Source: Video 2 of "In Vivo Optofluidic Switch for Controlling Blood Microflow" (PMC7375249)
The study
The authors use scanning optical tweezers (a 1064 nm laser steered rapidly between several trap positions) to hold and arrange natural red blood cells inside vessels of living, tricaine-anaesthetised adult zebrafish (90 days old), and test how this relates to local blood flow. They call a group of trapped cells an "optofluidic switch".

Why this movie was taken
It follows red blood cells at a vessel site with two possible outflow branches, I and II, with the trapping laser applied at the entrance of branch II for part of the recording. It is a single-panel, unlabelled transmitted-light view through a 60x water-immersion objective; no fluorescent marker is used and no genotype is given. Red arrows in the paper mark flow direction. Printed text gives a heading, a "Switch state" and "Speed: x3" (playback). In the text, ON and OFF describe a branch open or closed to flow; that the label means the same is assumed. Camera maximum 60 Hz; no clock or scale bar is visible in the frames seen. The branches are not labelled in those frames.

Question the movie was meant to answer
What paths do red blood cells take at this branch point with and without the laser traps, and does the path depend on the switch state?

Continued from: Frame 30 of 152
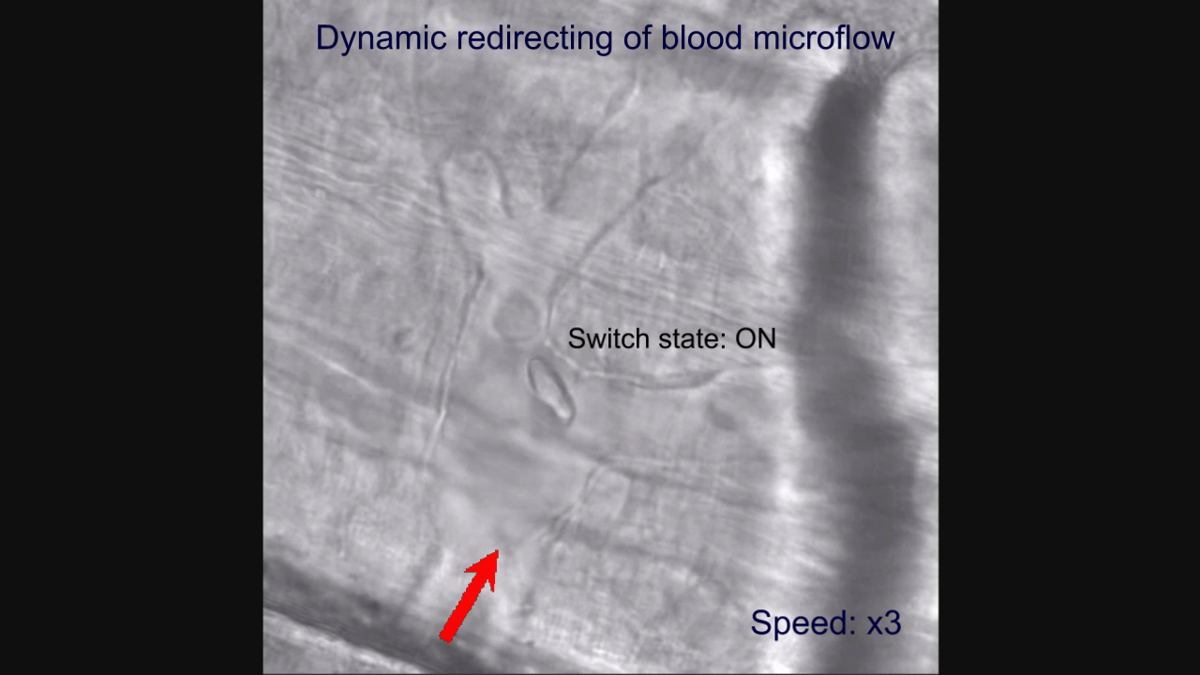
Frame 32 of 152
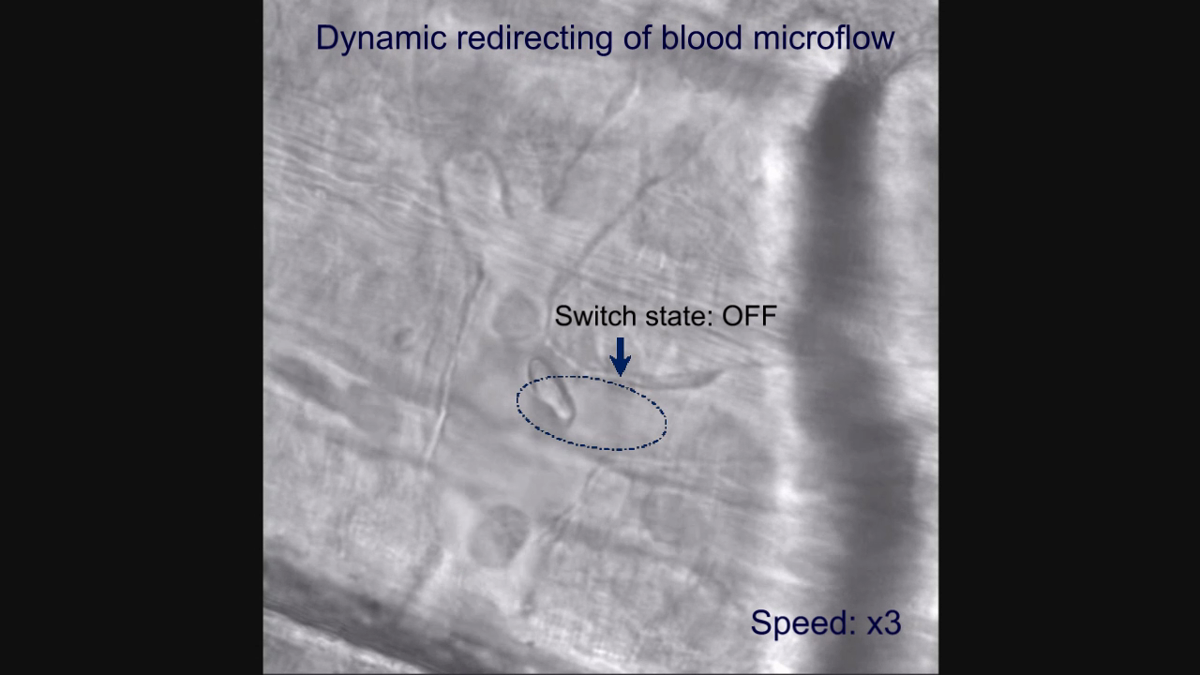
The switch is now labelled OFF, but the cells' routing has not yet visibly changed. The outline drawn at the side branch's entrance takes in the edge-on cell, and no cluster plugs the opening. This probably makes the side branch the switched branch II, with ON meaning open and OFF meaning that the entrance is to be blocked. The round and edge-on cells kept their places throughout ON and do not move as the label changes, so they were more likely lodged, adherent or sitting in slow plasma than optically held. The straight branch's lack of traffic then probably reflects its own high resistance or weak pressure drop.

The side branch has lost the narrow profile near the pigment and carries no sharp cell. A rounded cell with a faintly mottled interior has come up the parent vessel and should be the first test of routing under OFF. It may be a leukocyte or a red cell lying face-on. The crossing vessel still passes cells quickly, including a dense elongated one beyond the parent wall that has already gone.

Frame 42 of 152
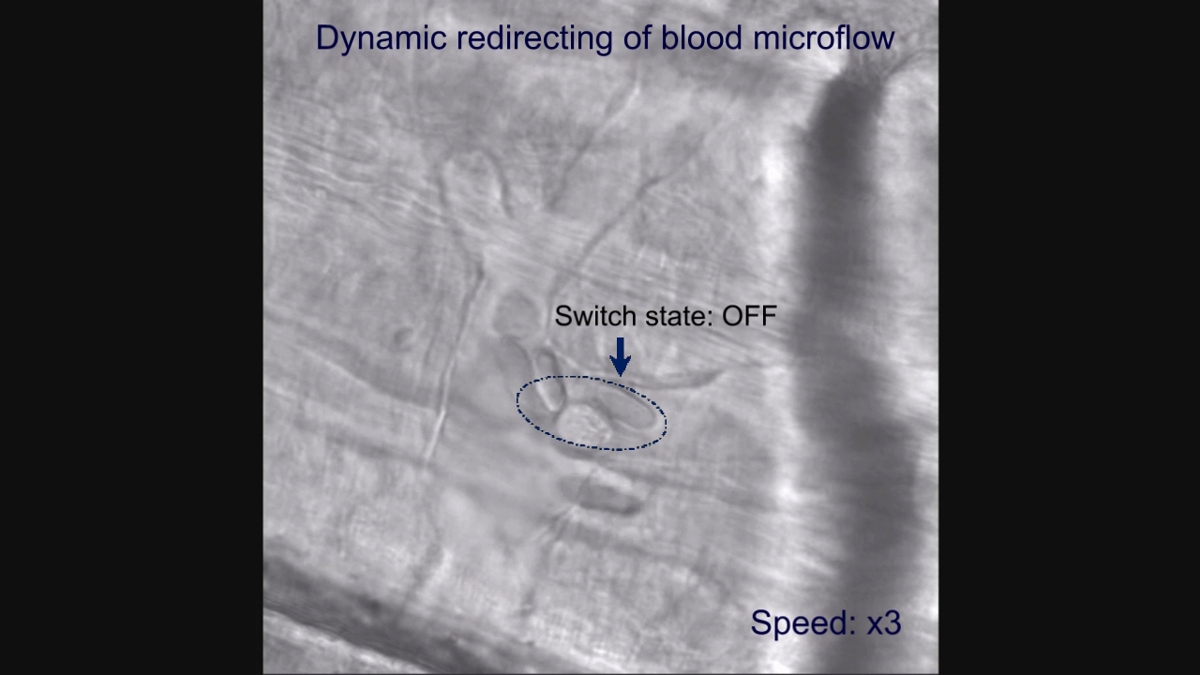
Cells are now accumulating at the side branch's entrance, and the next arrival is carried past it toward the straight branch's mouth. A rounded, coarsely textured cell comes up the parent vessel with an oval red cell close behind. The red cell most simply overtakes it, so that the oval comes to rest just inside the branch and the textured cell stops behind it, beneath the edge-on cell. Both then stay almost still. Such an abrupt halt, where earlier cells swept through, fits optical trapping under OFF, though spontaneous lodging is possible. The textured cell could be a leukocyte or a red cell in an unusual orientation.

This partial plug probably raises the side branch's resistance. It also crowds the edge-on cell, which yields a little and stands more upright, so that cell was never rigidly fixed. A following red cell pauses beside it, then moves along its other side to the straight branch's mouth, becoming narrower as it turns. That branch's entrance is therefore not fully closed, although the round cell remains there and no passage past it is yet seen. The dense cell beside the parent vessel probably belongs to the crossing vessel.

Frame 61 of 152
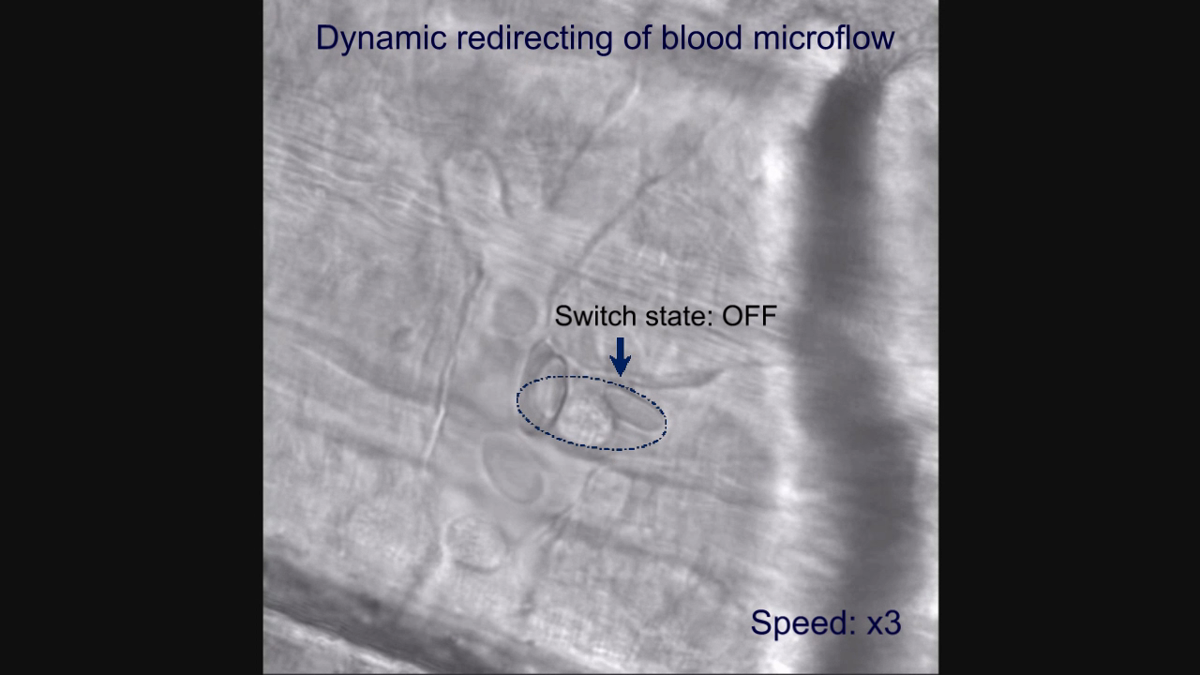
The side branch's entrance has become a stable plug, and red cells have stopped passing through it under OFF. The textured cell and the oval cell beyond it hold their places throughout. The following cell has settled against the edge-on cell, making one broad, overlapping profile. This corrects my last note: that cell joined the cluster rather than taking the straight branch. Several cells held together for so long fits a trapped group, though simple jamming could look the same.

The straight branch still passes none, its round cell unmoved, so blockage is supported but redirection is not yet.

The parent vessel itself is now nearly stagnant. It is almost empty at first, then a rounded, granular cell creeps up it while a red cell slips ahead toward the junction. That red cell also crawls, moving only about a sixth of its own length per frame. With one outlet plugged and the other barely open, cells probably have little flow to carry them. The granular cell is a little slower still; it is probably a leukocyte, perhaps also dragging on the wall. Its likeness to the plug's textured cell makes a leukocyte more plausible there too. Separate cells still flash by elsewhere, so the wider circulation continues.

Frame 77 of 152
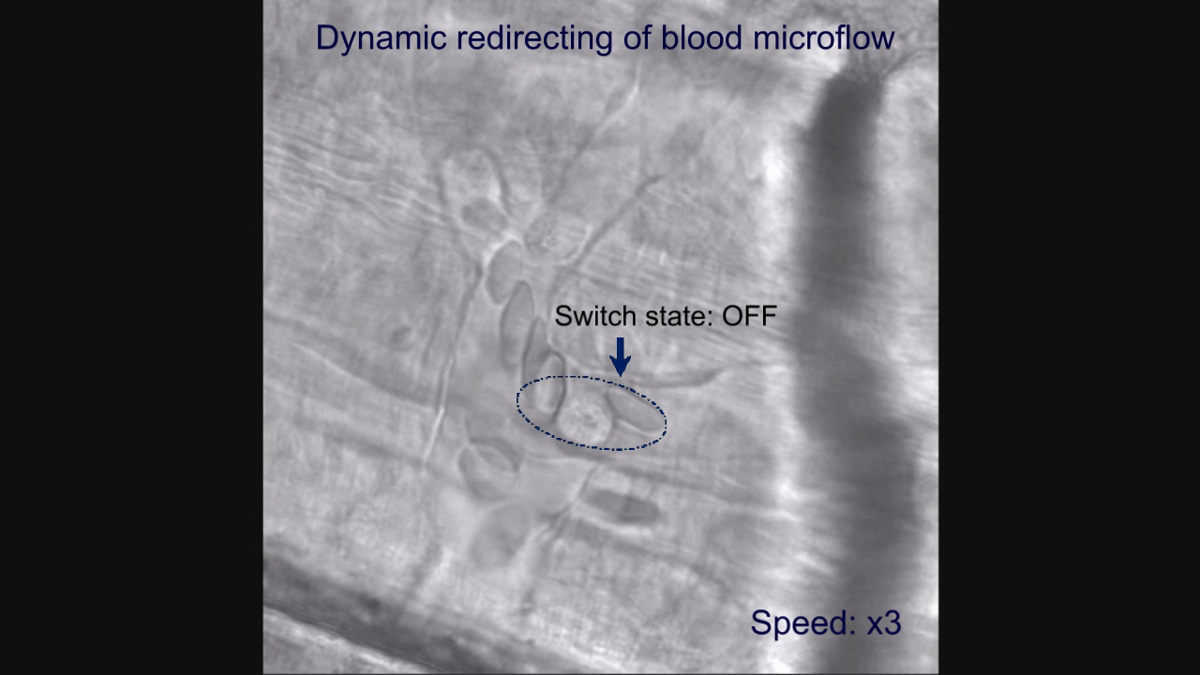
Red cells now take the straight branch while the side branch's entrance stays plugged, the first clear redirection in this movie. The slow red cell reaches the round cell first without dislodging it. The granular cell, probably a leukocyte, then speeds up with a train of red cells behind it and passes beside the edge-on cell. Only when it arrives does the long-parked round cell give way. Beyond, the branch divides again. The leading red cell leaves by one outlet, and the compact cell that sits at the mouth of the other is most simply the displaced round cell. The granular cell then lingers at the first outlet. More red cells follow, some lying side by side at first, then stretched into a narrow file along the wall.

The textured and oval cells of the plug do not yield, fitting optical holding. Blocking one outlet probably left more of the driving pressure to push flow through the other. The round cell was therefore only weakly held or idling in slow plasma, not firmly adherent. The bulky leukocyte may itself have pushed it free, and supply also rose, so the plug need not be the sole cause. The dense cell beside the parent vessel probably belongs to the crossing vessel.

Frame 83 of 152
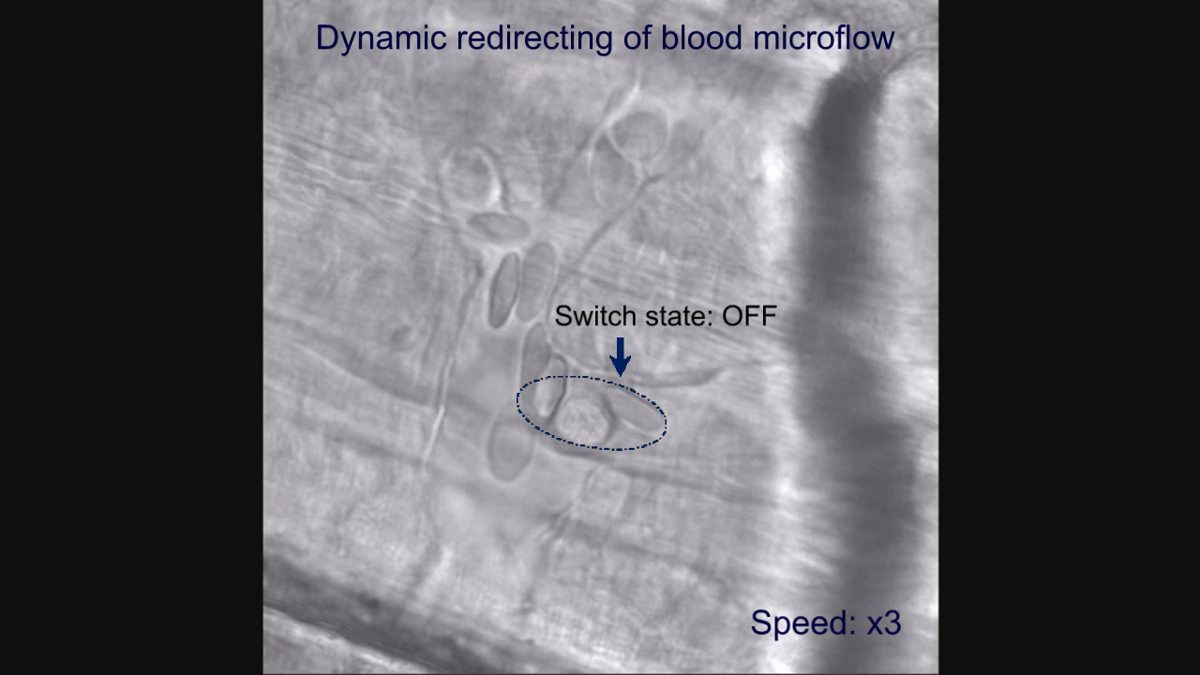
The blocked fork now sends a steady run of cells through the straight branch. Two red cells can be followed along most of the route: they come up the parent vessel, overlap beside the edge-on cell, almost stall there, then advance side by side to the next division. They lengthen and narrow on the way, probably as shear aligns their flattened bodies with the stream. A broad oval cell follows behind them.

The file ahead of them has split between the two outlets. The compact cell, most simply the former idle round cell, moves deeper into one, and the next red cell enters behind it and turns crosswise at the mouth. The granular cell moves off along the other outlet, with a red cell on its heels. Its departure opens that outlet, and traffic continues behind it, so its push alone is unlikely to sustain this flow.

The textured and oval cells stay fixed, and a narrow cell beside the edge-on cell stays at the dividing wall while others pass. It may be trapped or wedged. The plug thus blocks the side branch without sealing the straight one, supporting redirection, though fluctuating supply still complicates cause.

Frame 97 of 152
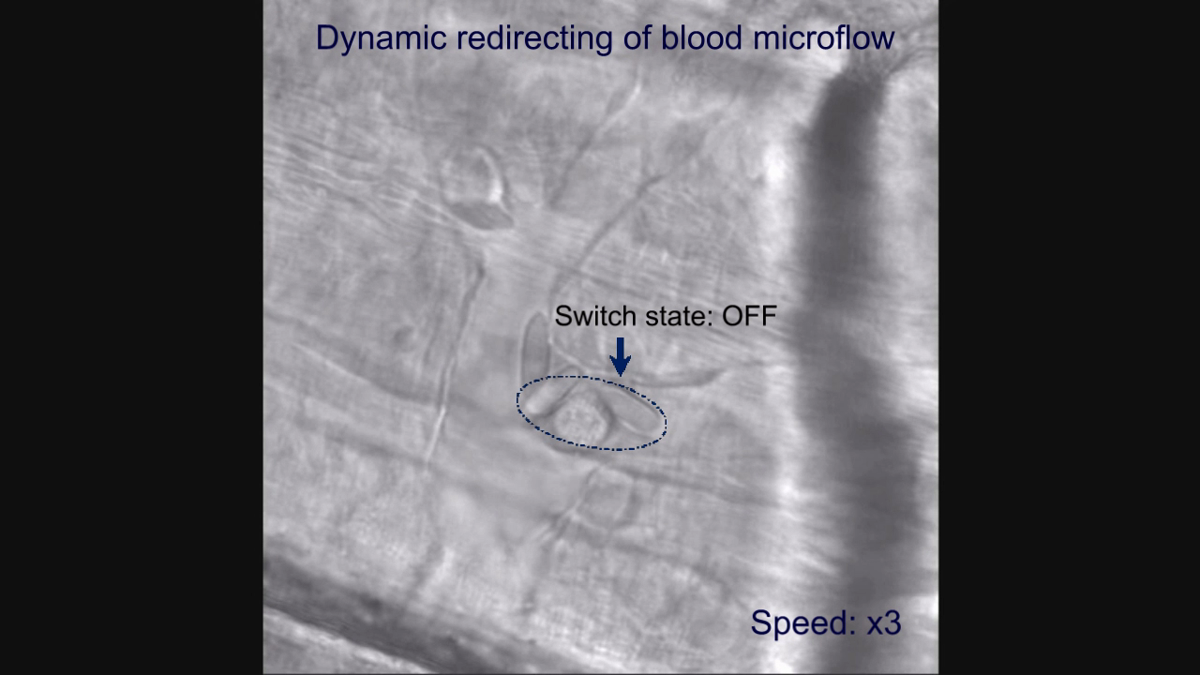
The straight branch clears three more red cells while the side branch stays plugged, strengthening the case for redirection. The granular cell leads the way out of the visible part of the open downstream outlet. The paired cells turn together into the same outlet and quickly leave along it. The broad oval cell behind them slows beside the cells at the dividing wall, slips past, and is most simply the blurred cell seen next in that outlet.

The other outlet passes none. The red cell lying crosswise at its mouth has tilted and narrowed but stayed, apparently wedged against the rounded body behind it, probably the displaced round cell. This natural obstruction probably raises resistance there and favours the open outlet.

Within the plug, the textured cell and the oval one hold position, while the edge-on cell at the dividing wall swings oblique without escaping, so it is restrained but can pivot. As it turns, the narrow red cell beside it stretches along the straight branch's wall and edges into that branch, then idles there. The parent vessel has meanwhile emptied of visible cells, so this cell's slow progress probably reflects a supply lull and weak flow. No new cell tests the routing.

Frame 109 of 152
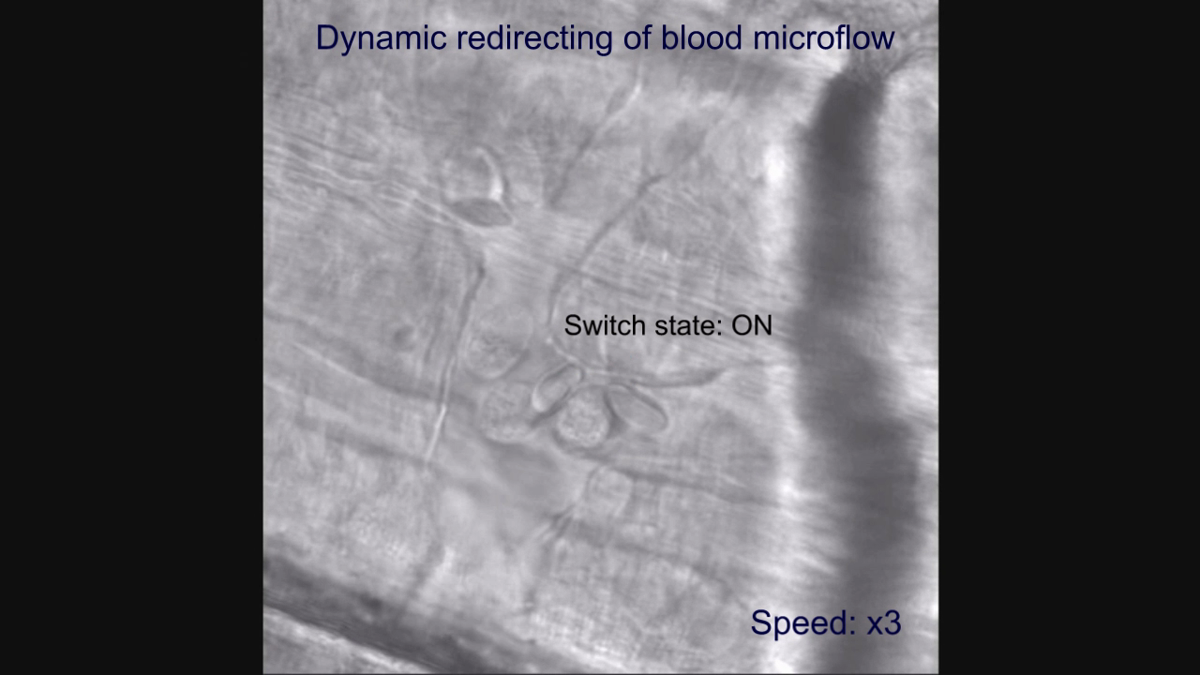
The switch has just returned to ON, but the side branch's plug has not yet cleared. The textured cell and both neighbouring red cells remain at its entrance, though the wall cell and the downstream oval now show broader, clearer profiles. Release from optical torque could let them turn, as could jostling by new arrivals, and neither shows resumed flow.

Just before the change, the straight branch still served as the outlet. The elongated red cell that had long sat beside the wall cell idled, edged forward and then left, most simply becoming the blurred cell seen in the open downstream outlet. It came free while the plug held, so it was probably wedged by its neighbours and not trapped itself.

Supply then recovered as rounded, granular cells came up the parent vessel to the junction. Two such cells now sit at the straight branch's mouth, one just inside, so their turn began under or around OFF. They may be leukocytes or nucleated red cells seen face-on. Blurred cells meanwhile kept moving along the probable crossing vessel.

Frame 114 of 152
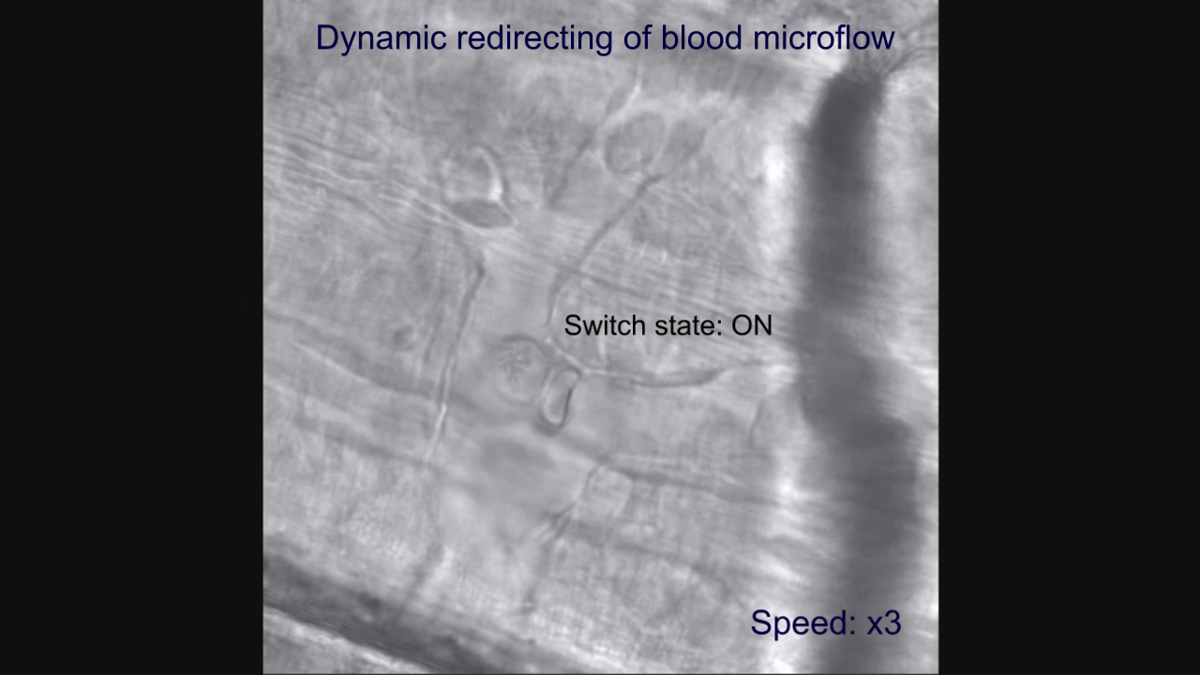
The side branch reopens soon after the return to ON, and its plug comes apart in order. The downstream oval cell leaves first; the textured cell edges forward, then travels rapidly toward the pigment. A red cell from the parent vessel slips under the entrance and most simply becomes the narrow cell just behind it. The branch is then almost empty. This favours loss of optical restraint over jamming or firm adhesion, while the textured cell's delay may reflect wall friction.

Flow in the straight branch appears to weaken. Its leading granular cell enters the open downstream outlet but advances in shrinking steps, and the second stalls at the branch's mouth, much as the round cell did during the first ON. With resistance gone from the side branch, pressure probably drives more flow there again.

The wall cell stays, pivoting upright, so it is probably caught on the dividing wall and was not held by the traps alone.

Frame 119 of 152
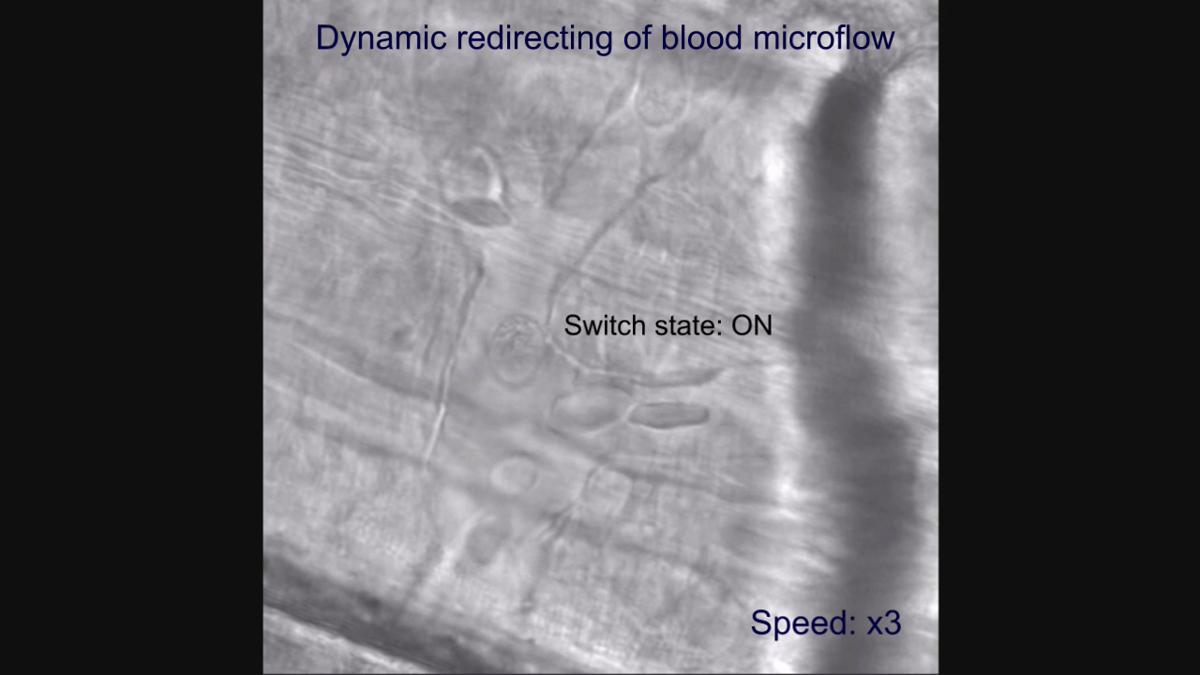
The side branch has regained its role as the outlet under ON, and it now draws away the cell that had been left at the dividing wall. That cell stands upright at first, then most simply swings to lie along the side branch, hesitates just inside the entrance and moves downstream as a narrow, elongated cell. Its late release suggests that it straddled the divide between opposing streams or stuck weakly, until restored flow, perhaps with a nudge from its granular neighbour, turned it free. It was therefore not lastingly caught there.

A large oval red cell comes up the parent vessel and is probably the one now following it into the side branch; two more lie behind.

Meanwhile, both granular cells in the straight branch route drift slightly onward, then stop, one at the branch's mouth and one in the open downstream outlet. With supply recovering, this slowdown fits flow returning to the side branch rather than a general lull. This reversal strengthens the case for optical control, although the granular cells could add resistance of their own.

